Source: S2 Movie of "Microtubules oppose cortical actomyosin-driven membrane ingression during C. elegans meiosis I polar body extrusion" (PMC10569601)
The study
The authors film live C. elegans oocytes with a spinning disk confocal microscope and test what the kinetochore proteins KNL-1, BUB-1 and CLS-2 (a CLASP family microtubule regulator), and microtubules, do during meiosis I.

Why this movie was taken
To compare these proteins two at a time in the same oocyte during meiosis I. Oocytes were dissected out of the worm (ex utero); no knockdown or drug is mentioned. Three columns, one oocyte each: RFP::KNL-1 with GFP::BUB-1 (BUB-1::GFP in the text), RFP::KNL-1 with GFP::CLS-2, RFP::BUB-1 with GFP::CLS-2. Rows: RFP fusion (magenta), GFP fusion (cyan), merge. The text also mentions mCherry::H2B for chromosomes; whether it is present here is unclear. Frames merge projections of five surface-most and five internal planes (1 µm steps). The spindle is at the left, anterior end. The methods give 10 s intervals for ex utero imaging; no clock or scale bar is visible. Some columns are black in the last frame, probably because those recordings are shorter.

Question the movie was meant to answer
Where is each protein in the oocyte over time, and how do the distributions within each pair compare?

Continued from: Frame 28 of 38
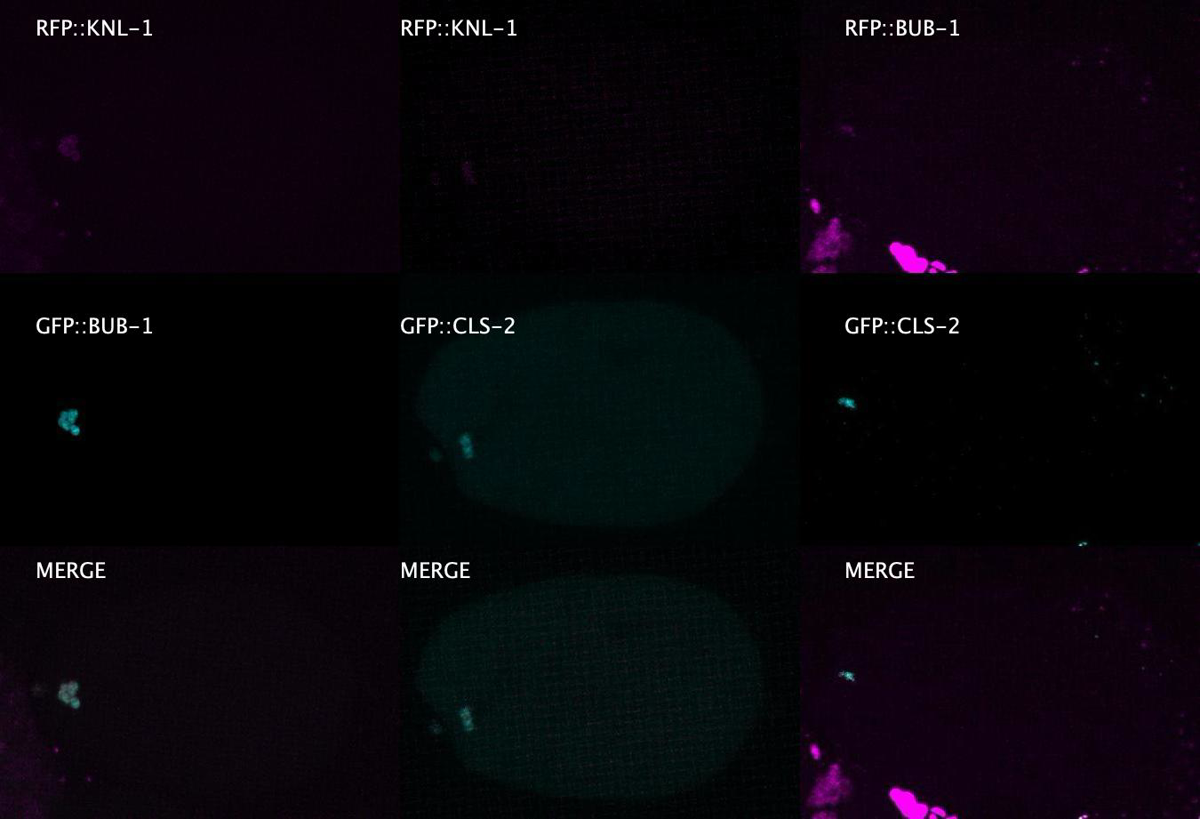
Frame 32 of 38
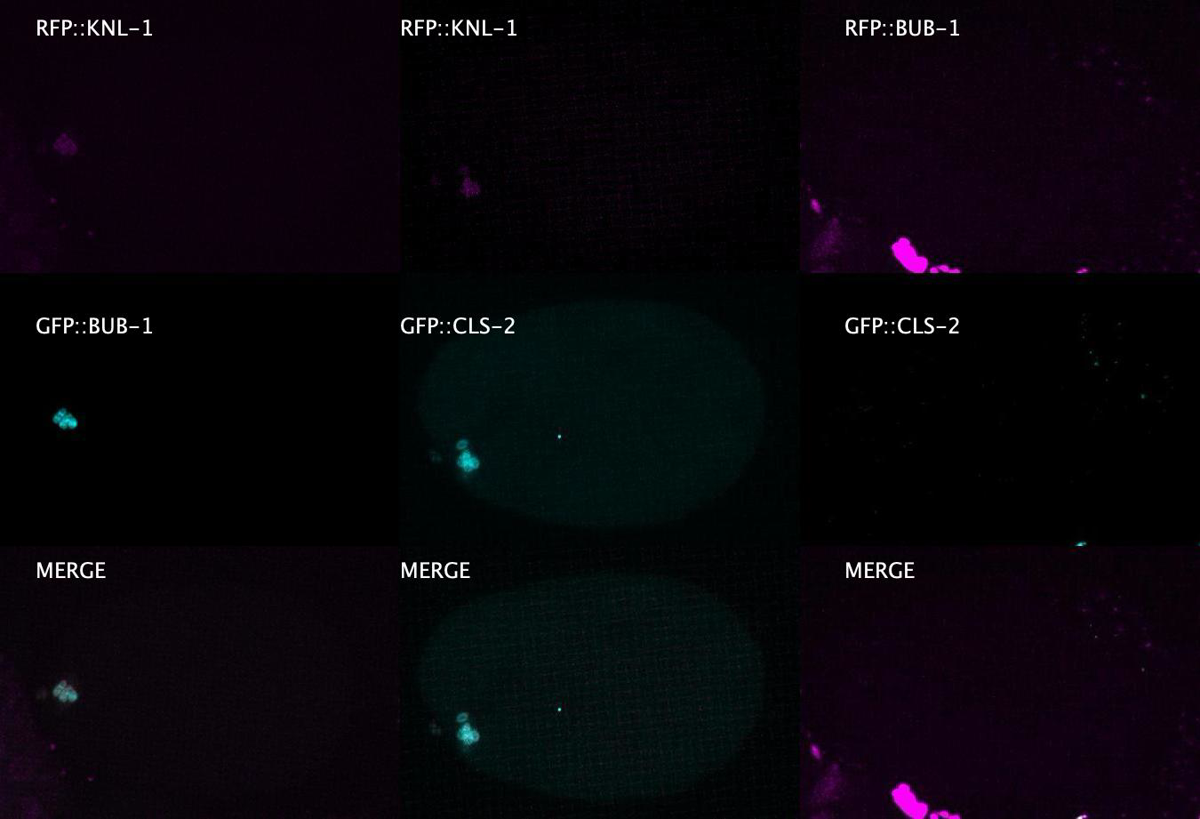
The middle oocyte is probably loading kinetochores steadily for meiosis II. CLS-2 brightens frame by frame on the retained chromosomes while its cytoplasmic pool barely changes, so the gain is local recruitment. The bar bends and gathers into a cluster of ring-like lobes, with one lobe slightly apart, as expected if CLS-2 coats chromosome surfaces and the chromosomes are being drawn together. KNL-1 strengthens in the same pattern, supporting the kinetochore reading. The presumed polar-body signal stays faint, so loading favours the retained set. A mid-cell CLS-2 speck appears only in the last frame, too late to call a rod.

In the left oocyte, BUB-1 and KNL-1 stay together on a compact cluster that rearranges near the anterior cortex with little further gain.

The right oocyte is probably dismantling its central spindle: CLS-2 shrinks to an inward-shifting remnant, then almost vanishes after spindle BUB-1. It shows no kinetochore reloading yet.

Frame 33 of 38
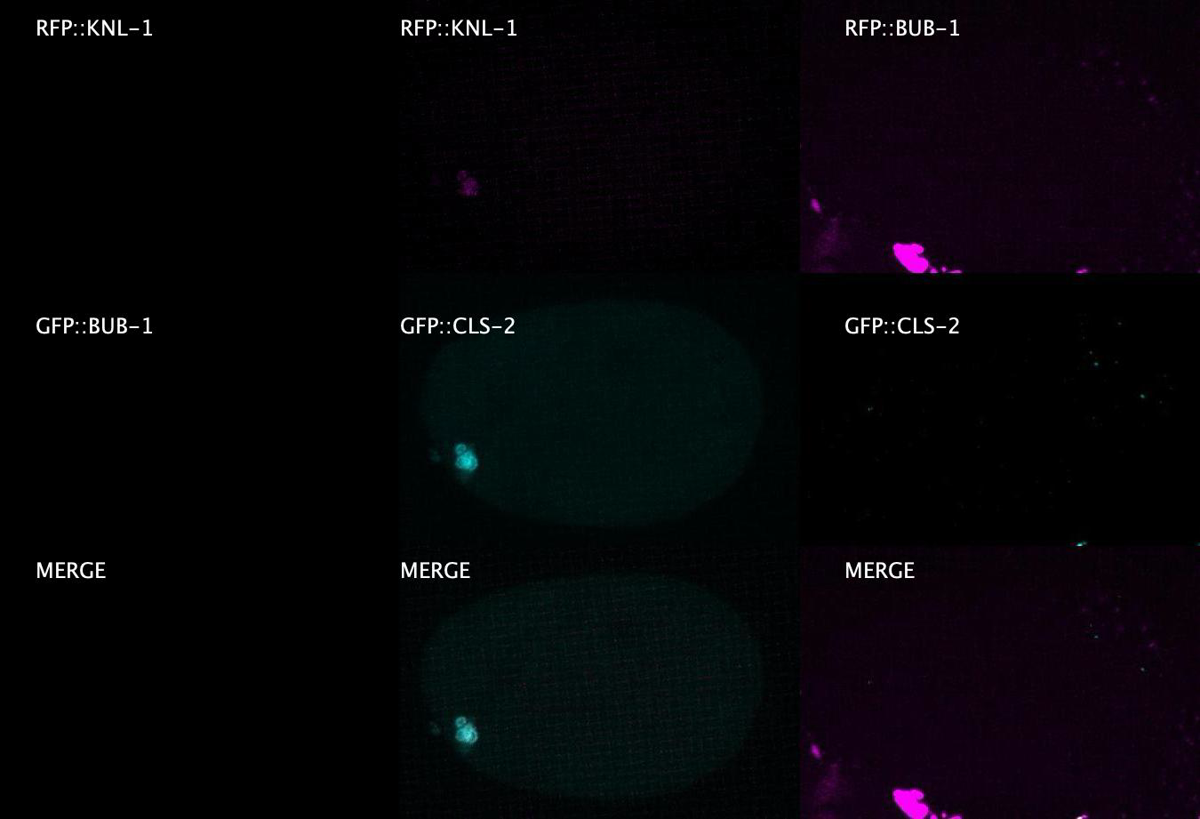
The middle oocyte is probably still gathering its retained chromosomes for meiosis II. The CLS-2-coated lobe that sat slightly apart now lies against the main cluster, and KNL-1 covers the same compact group. The lobes still look like small rings, so CLS-2 appears to stay on chromosome surfaces as they come together. Microtubules of the forming second spindle could be drawing them in, but a small rotation of the cluster would look similar in projection. CLS-2 stays faint at the presumed polar body. The mid-cell CLS-2 speck is gone after one frame, so it was not a returning rod.

The right oocyte shows no clear change. Neither BUB-1 nor CLS-2 has returned at the anterior, consistent with the gap between anaphase I release and meiosis II loading seen in the other two.

The left recording has ended: both channels go black at once, background included, so this is not loss of KNL-1 or BUB-1. Its last view was of loaded, clustered chromosomes.

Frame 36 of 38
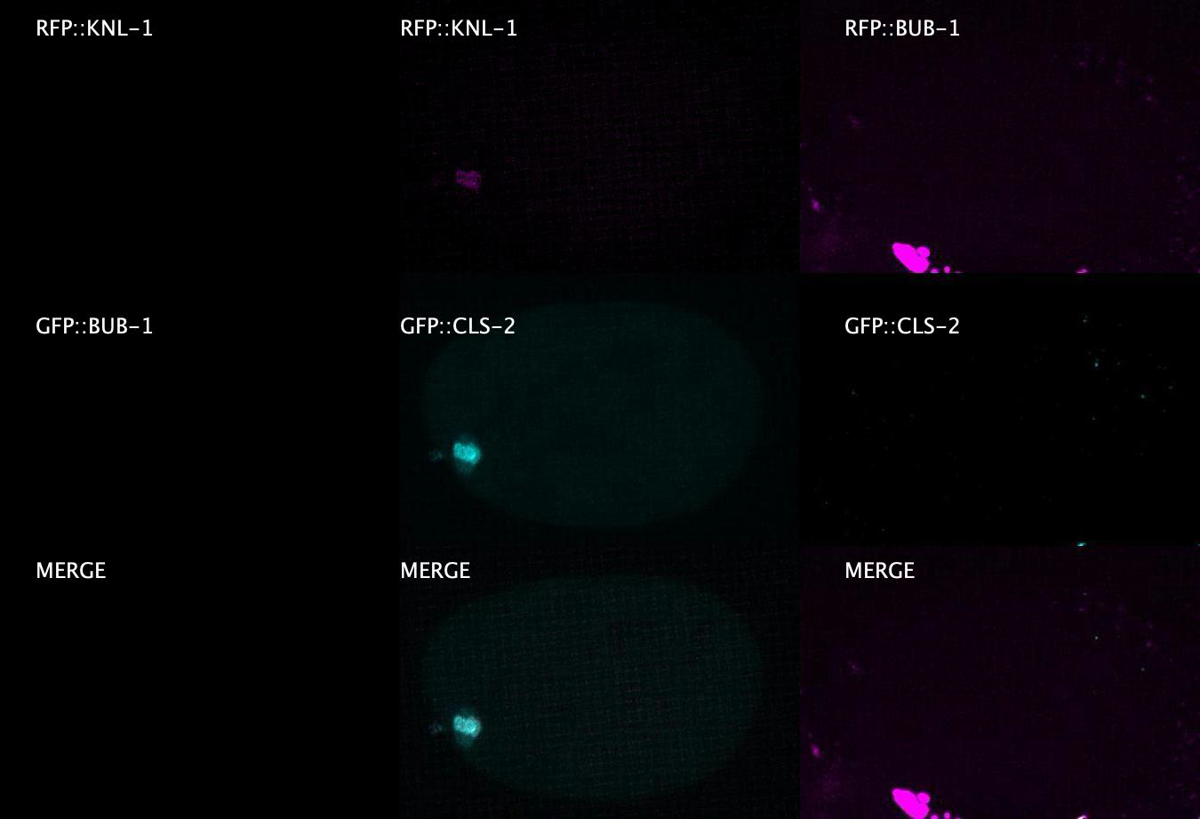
The middle oocyte is probably organising its retained chromosomes on a forming meiosis II spindle. The CLS-2-coated lobe that had come against the cluster swings to its anterior side, stands slightly apart for one frame, then joins a short row that tightens into a compact block. The earlier contact was therefore not a settled join, and whole-cluster rotation may explain part of the movement. CLS-2 still outlines ring-like lobes, while KNL-1 resolves into roughly parallel bands over the same group, consistent with kinetochores becoming aligned. A faint CLS-2 haze around the cluster could be spindle microtubules, although out-of-focus signal would look similar. The presumed polar body keeps only weak signal. A mid-cell CLS-2 speck lasts one frame, so rods have still not returned.

In the right oocyte, a faint BUB-1 patch appears near the former spindle site only at the end. It may be the start of kinetochore reloading, but one frame cannot establish that.

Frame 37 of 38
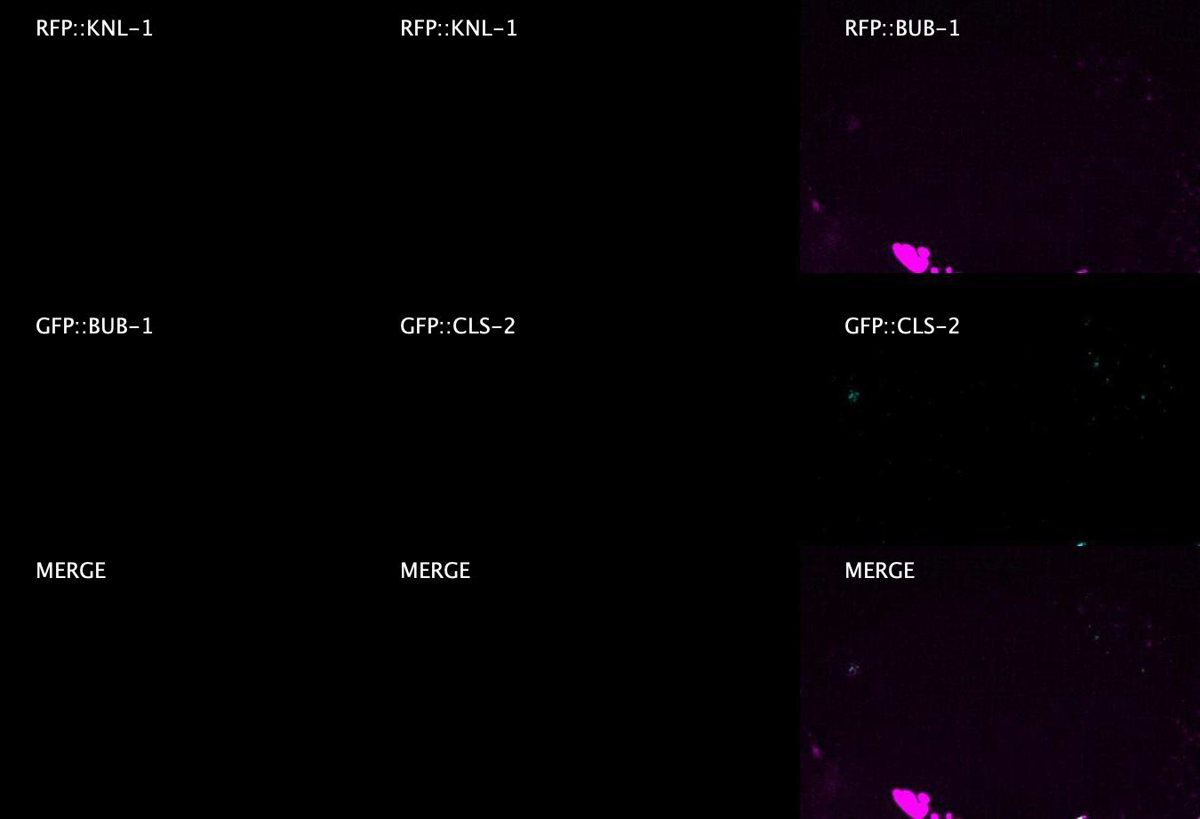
The right oocyte is probably starting to reload its kinetochores for meiosis II. The faint BUB-1 patch near the former spindle site persists for a second frame, and CLS-2, at most a speck there before, now forms a small, granular cluster at the same place. This strengthens the earlier tentative reading. BUB-1 becoming visible first fits the known pathway in which it brings in CLS-2 through HCP-1/2, but a one-frame lead with different detection thresholds cannot establish the order. The cluster is probably the retained chromosomes, because CLS-2 had almost vanished from this region between the anaphase I central spindle and now.

Small CLS-2 and BUB-1 specks near the posterior cortex were already present and do not lengthen into rods, so chromosomes again seem to load before any rods return.

The middle recording has ended: its cytoplasmic CLS-2 disappears along with both chromosome signals, so this is not protein release.

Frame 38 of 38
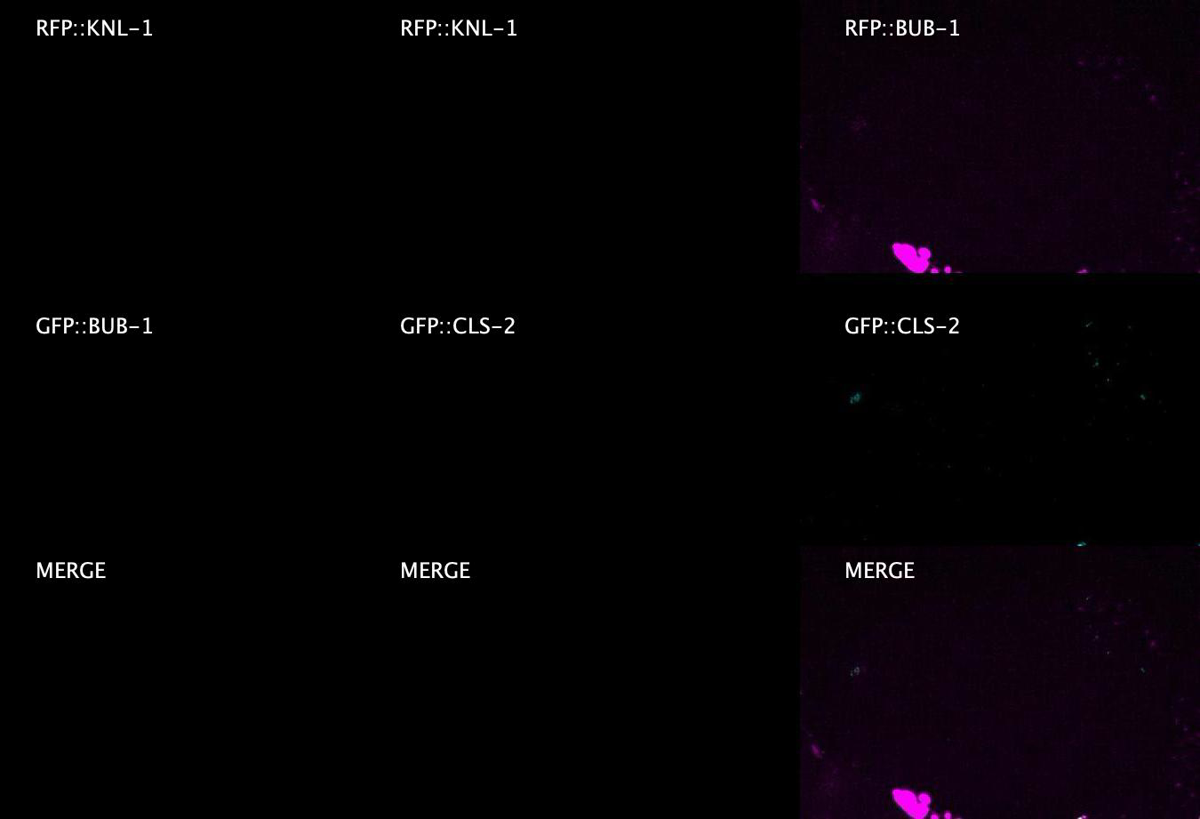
The right oocyte probably continues to hold newly loaded kinetochore proteins on its retained chromosomes. The CLS-2 cluster persists for a second frame and BUB-1 for a third, at the same anterior site. This favours reloading over a passing speck, although neither protein clearly brightens. The CLS-2 grains sit slightly differently, perhaps because the chromosomes are shifting, but the change is too small to call congression.

Posterior cortical specks flicker without lengthening, and several show BUB-1 or CLS-2 alone, so they are not convincing shared rods. Rods therefore have not visibly returned in any oocyte by the end of its recording, while chromosomes have begun reloading in all three. Loss of rod protein before spindle protein, then reloading at chromosomes, is the shared pattern here. It suggests that local chromosome or spindle signals, probably kinases and phosphatases, help decide where these proteins assemble, but this movie does not test that.

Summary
KNL-1, BUB-1 and CLS-2 occupy two sites in meiosis I: the anterior spindle with its chromosomes, and rods scattered through the cytoplasm and cortex. All three oocytes begin with both (frame 1), at different stages. Each probably passes through anaphase I, when the rods lose their proteins: the left by about frame 9, the middle over frames 10–14, and the right finally over frames 18–21, after an unexplained fall in rod signal over frames 1–9. The spindle pool outlasts the rods. In the left oocyte KNL-1 splits into two patches flanking BUB-1 (frames 11–12), probably separating homologs. BUB-1 then leaves the spindle, while CLS-2 persists, probably on central-spindle microtubules, and shrinks. In the middle oocyte the cortex folds inward beside it (from about frame 16), shallow furrows cross the posterior cortex (most clearly around frame 21), and by frame 28 an outer signal lies outside the cytoplasm, consistent with polar body extrusion. The proteins return mainly to presumed retained chromosomes: left from about frame 20, middle from 25–26, right at 36–38. Rods do not visibly return. At the stated 10 s interval the movie would span about six minutes, but this is probably too short. The paper's S1 movie takes roughly 1.5–3 times as many frames from rod loss to reloading, and anaphase I with polar body extrusion takes about six minutes in other work (PMC7571700). Frames here may be nearer 20–30 s apart, or 12–18 minutes in all, but no clock confirms it.

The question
Partly answered. Frame 1 clearly shows each pair sharing most rods and the spindle region, and frame 9 shows KNL-1 and CLS-2 still together on the middle oocyte's rods. The overlap is not complete. BUB-1 forms a band across the left spindle that KNL-1 lacks (frame 1). CLS-2 fills the spindle interior, has a cytoplasmic pool, and remains on the spindle after KNL-1 (frames 13–23) and BUB-1 (frames 24–32) fade. After anaphase, the left oocyte's outer spot, probably the polar-body set, has KNL-1 but no clear BUB-1 (frames 20–28). The retained chromosomes reload both members of each pair (frames 23, 33, 38). Exact order of loading and release is unresolved, because there is one oocyte per pair, detection thresholds differ, and chromosomes are not identified.

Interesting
1. Rods shorten and clump before losing protein (middle oocyte, frames 5–9). They may be pliable assemblies that compact before dissolving; in other work long rods also compact earlier, by ovulation (PMC13245919). I am moderately sure of the shortening and unsure of the cause. Photobleaching recovery on single rods, and depolymerising microtubules or blocking cortical flow, would test whether subunit exchange or outside forces drive it.

2. Chromosomes reload without visible rods. Chromosomes may compete better for limited protein, or local kinases may permit assembly only there. I am fairly sure of the pattern: the recordings here end early, but in the S1 movie the dissected GFP::CLS-2 oocyte shows no rods returning through meiosis II. Acute kinase or phosphatase inhibition with a chromosome marker would separate these explanations.

3. The retained set gains much more CLS-2 (middle oocyte, frames 28–33) and BUB-1 (left oocyte, frames 23–32) than the presumed polar body. Closure may cut the polar body off from cytoplasmic protein. I am fairly sure of the pattern, because in the S1 movie, where histone marks both sets, the outer set also gains little CLS-2. I am unsure of the cause. A membrane marker, and comparison with oocytes that fail extrusion, would test it.

